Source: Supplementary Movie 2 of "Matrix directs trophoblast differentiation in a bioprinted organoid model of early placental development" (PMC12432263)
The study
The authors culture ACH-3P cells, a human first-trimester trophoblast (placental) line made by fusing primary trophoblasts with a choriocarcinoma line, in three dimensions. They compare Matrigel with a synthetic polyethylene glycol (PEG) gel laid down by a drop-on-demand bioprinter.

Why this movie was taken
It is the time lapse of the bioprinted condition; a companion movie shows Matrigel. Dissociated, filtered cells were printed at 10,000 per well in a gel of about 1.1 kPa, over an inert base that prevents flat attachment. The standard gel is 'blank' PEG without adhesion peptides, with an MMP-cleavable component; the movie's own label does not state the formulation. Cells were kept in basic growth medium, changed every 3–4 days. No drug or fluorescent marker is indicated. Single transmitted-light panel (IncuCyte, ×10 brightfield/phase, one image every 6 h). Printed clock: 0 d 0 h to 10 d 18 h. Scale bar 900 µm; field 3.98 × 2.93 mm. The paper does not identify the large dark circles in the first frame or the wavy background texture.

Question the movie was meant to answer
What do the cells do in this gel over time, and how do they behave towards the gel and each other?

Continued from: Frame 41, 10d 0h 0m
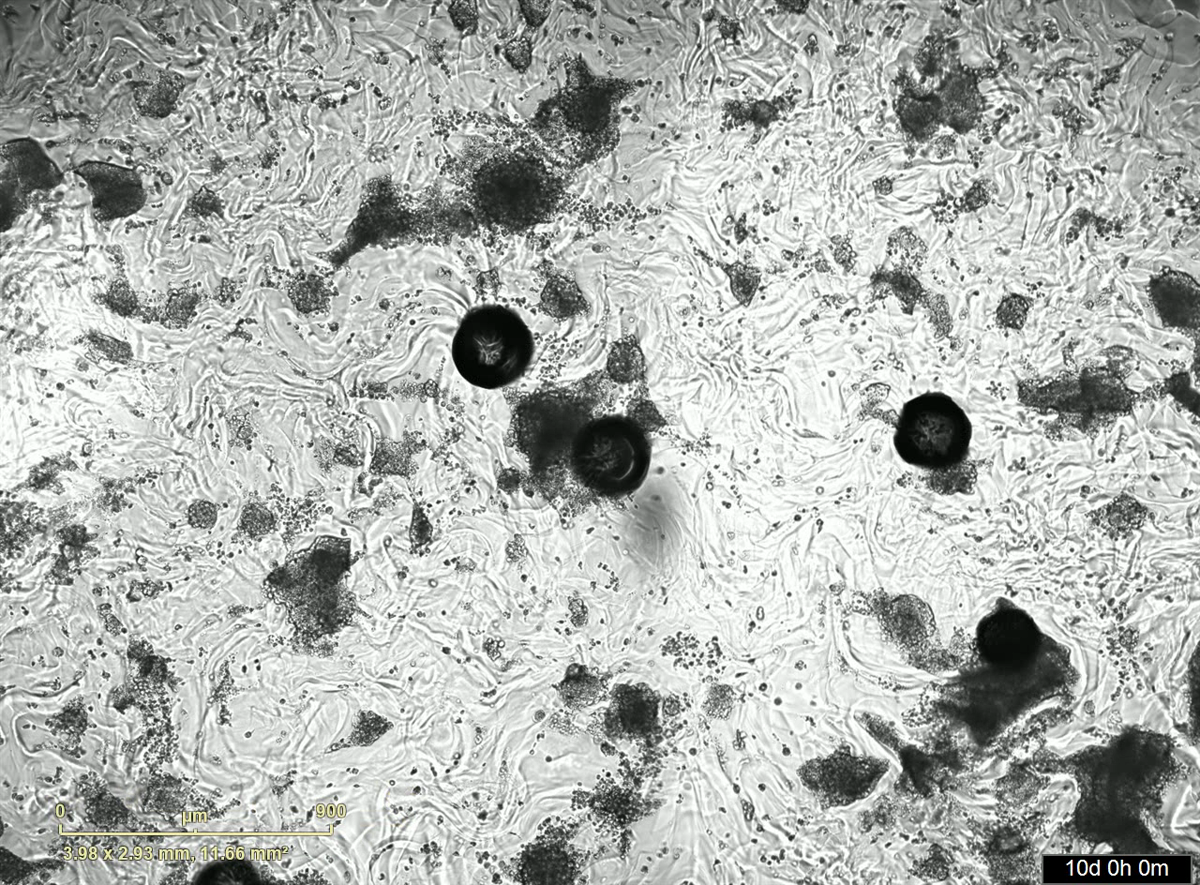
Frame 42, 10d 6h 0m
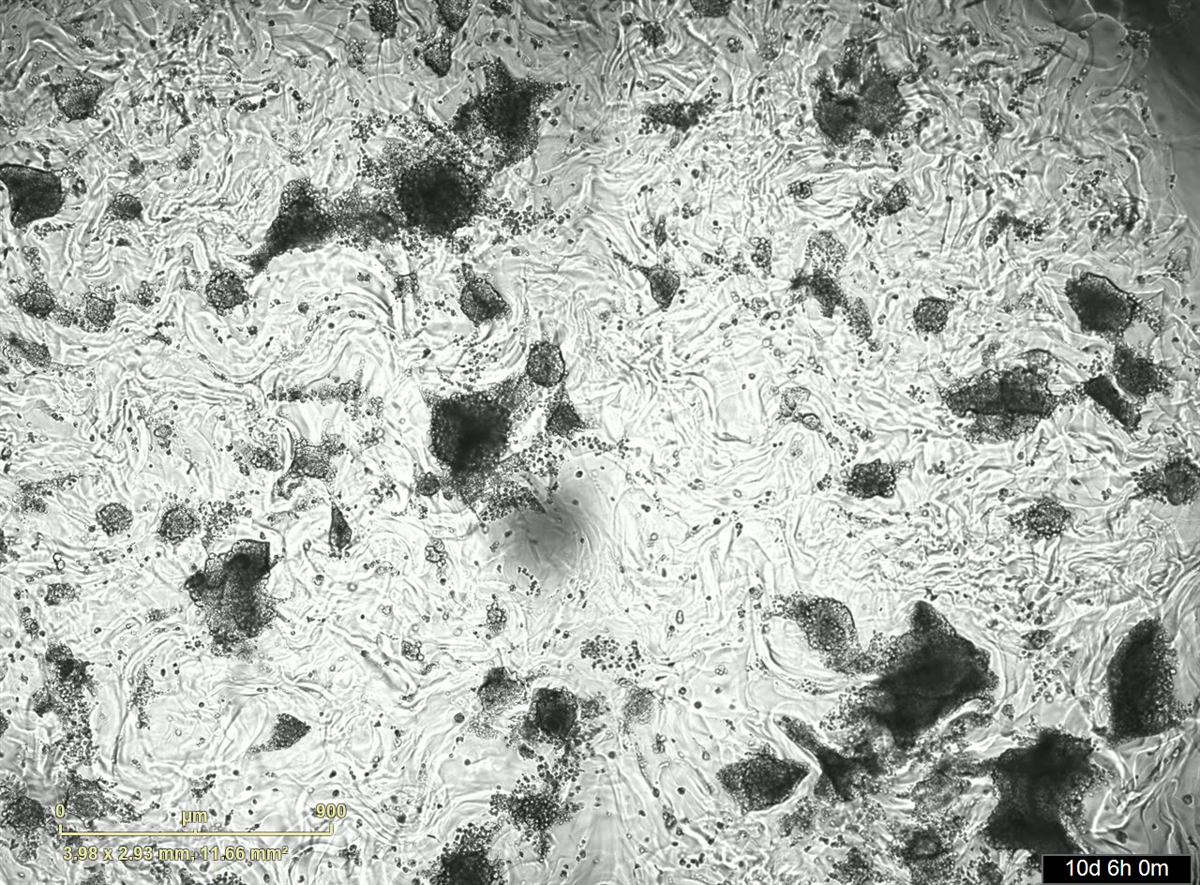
The cell assemblies come through the third bubble episode largely intact, with no clear growth or whole-body merging in these 6 h. All the dark spheres vanish, fitting transient gas. They uncover the central aggregate, whose dense core is about 260–275 µm wide, and the pointed upper end of the lower-right mass.

Loose cells keep their pattern too: those bridging the upper-central bodies, the string along a gel fold and the isolated patch near the bottom are all still there, so gel or weak contacts probably hold them. Below the central core, the fan of rounded cells reappears much as it was before the bubble, so it too withstood the disturbance. Dense cellular material links this core to its upper companion, which stays round; contact has not yet led to remodelling, perhaps because the bridge transmits little tension.

At left, the round aggregate that arrived at the medium change moves about 25 µm and its surface becomes beaded. At upper left, a small ragged aggregate now looks compact, so its apparent loosening may have been partly optical. The whole field shifts about 270 µm, bringing bodies in at the right edge. No clear invasive strands appear.

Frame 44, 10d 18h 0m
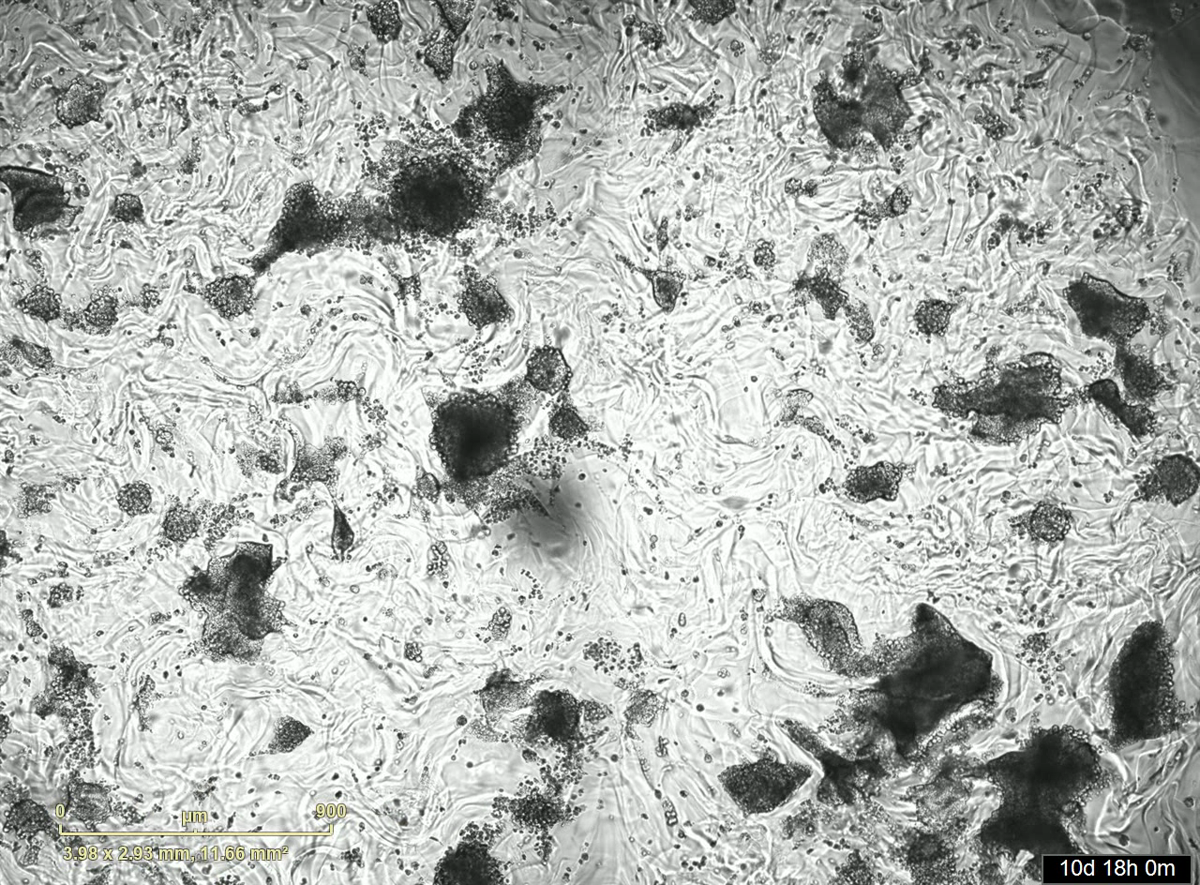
The cell assemblies end the movie still rearranging locally rather than growing visibly: large cores barely widen, while small bodies move, join or loosen. At left, the round aggregate that arrived at the last medium change, about 100 µm wide, shifts some 90–100 µm in 12 h, becoming irregular midway and round again, while its neighbour stays put. The reshaping suggests cells crawling or contracting together, but a body that was recently carried here may be barely attached, so rolling or drift is equally possible.

At far right, cells fill the gap between a large aggregate and the clump below it, forming a bent, still unrounded body. Rounded cells bulge from more margins, and the left-edge aggregate loses its smooth outline, probably through weaker junctions, division or shedding. The upper companion stays round beside the central core.

Over almost 11 days, cells in this gel mainly compact, grow and coalesce, then loosen unevenly, while a few bodies remain mobile. Even now the outgrowths are blunt groups of rounded cells rather than thin invasive strands, though the fate and viability of the loose cells remain unknown.

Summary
ACH-3P trophoblast cells build tissue here mainly by holding onto each other, probably through cadherin junctions and cortical tension. They start as scattered singles and small clumps. By 18 h, touching cells have compacted into rounder aggregates. From about 2 d to 5 d the aggregates grow, most likely by division: the central one widens from about 90 µm at 18 h to about 215 µm at 4 d 18 h. Its volume triples in the last 36 h, a doubling time near 23 h, which the 14.8 h generation time measured in flat culture could supply (PMC2263055). Neighbours also meet and coalesce, beginning near the lower-right corner by 1 d 18 h. Small pairs round up within about 12 h (2 d 18 h), whereas large masses stay lobed or angular.

After about 7 d, the dense central core widens little, to about 260–280 µm by 10 d 6 h. Skirts of rounded cells bridge neighbours by about 8 d, and by 9 d 18 h small bodies loosen too. Most aggregates hold their places through bubble episodes near 3 d, 6 d and 10 d, probably medium changes, but each time a few round ones vanish, and at 6 d and 10 d others of similar size appear elsewhere. At 10 d 18 h many small bodies and single cells remain.

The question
The movie answers this partly. Towards each other, the cells are clearly cohesive: they compact (0 d 6 h to 18 h), enlarge (2 d 6 h to 4 d 18 h) and merge (1 d 18 h, 2 d 18 h, 5 d 18 h, 7 d 0 h). Overlap is not always merging: below centre (5 d 18 h) and at upper left (8 d 12 h), a body lies over a neighbour and is later gone. Towards the gel, most stay in place, while a few are loosely held and roll, drift or are swept away. Late cells spread as rounded skirts, blunt arms and lines along folds (8 d 12 h to 10 d 18 h), but may be crawling, shed or dying.

The companion Matrigel movie makes the contrast: there, aggregates also grow and join but bristle with short spikes by about 5 d 18 h, and thin elongated processes reach into the gel by 9 d 18 h. No such processes are seen in PEG. Matrigel supplies laminin, the matrix on which ACH-3P invade best in other work (PMC2263055), so missing ligands are a likely reason, though stiffness and gel structure differ too. Neither movie measures division, viability, subtype or gel cleavage.

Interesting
First, core growth slows as skirts spread. Cells may stop dividing inside, die, or leave for the skirt. The slowing is fairly clear in projected width, but its cause is uncertain. EdU, cleaved caspase-3 and hypoxia staining of sections at days 4, 7 and 10 would distinguish these.

Second, contact does not always produce coalescence. The central aggregate absorbs its lower companion by about 7 d 12 h, yet the upper one stays round beside it through 10 d 18 h. They may differ in cadherins, tension or differentiation, lie at different depths, or have gel between them. I am moderately sure of the difference; confocal E-cadherin imaging and pairing of labelled aggregates would test it.

Third, compact bodies become angular and loosen along gel folds, and some are free to move. This could mean a shift towards an extravillous-like state, softened gel, or shedding. About 40% of ACH-3P cells carry HLA-G even in flat culture (PMC2263055), so HLA-G staining must be read against that starting level. Viability staining, late gel rheology, imaging in depth, and comparison with adhesion-peptide, MMP-inhibited or non-cleavable gels would help.

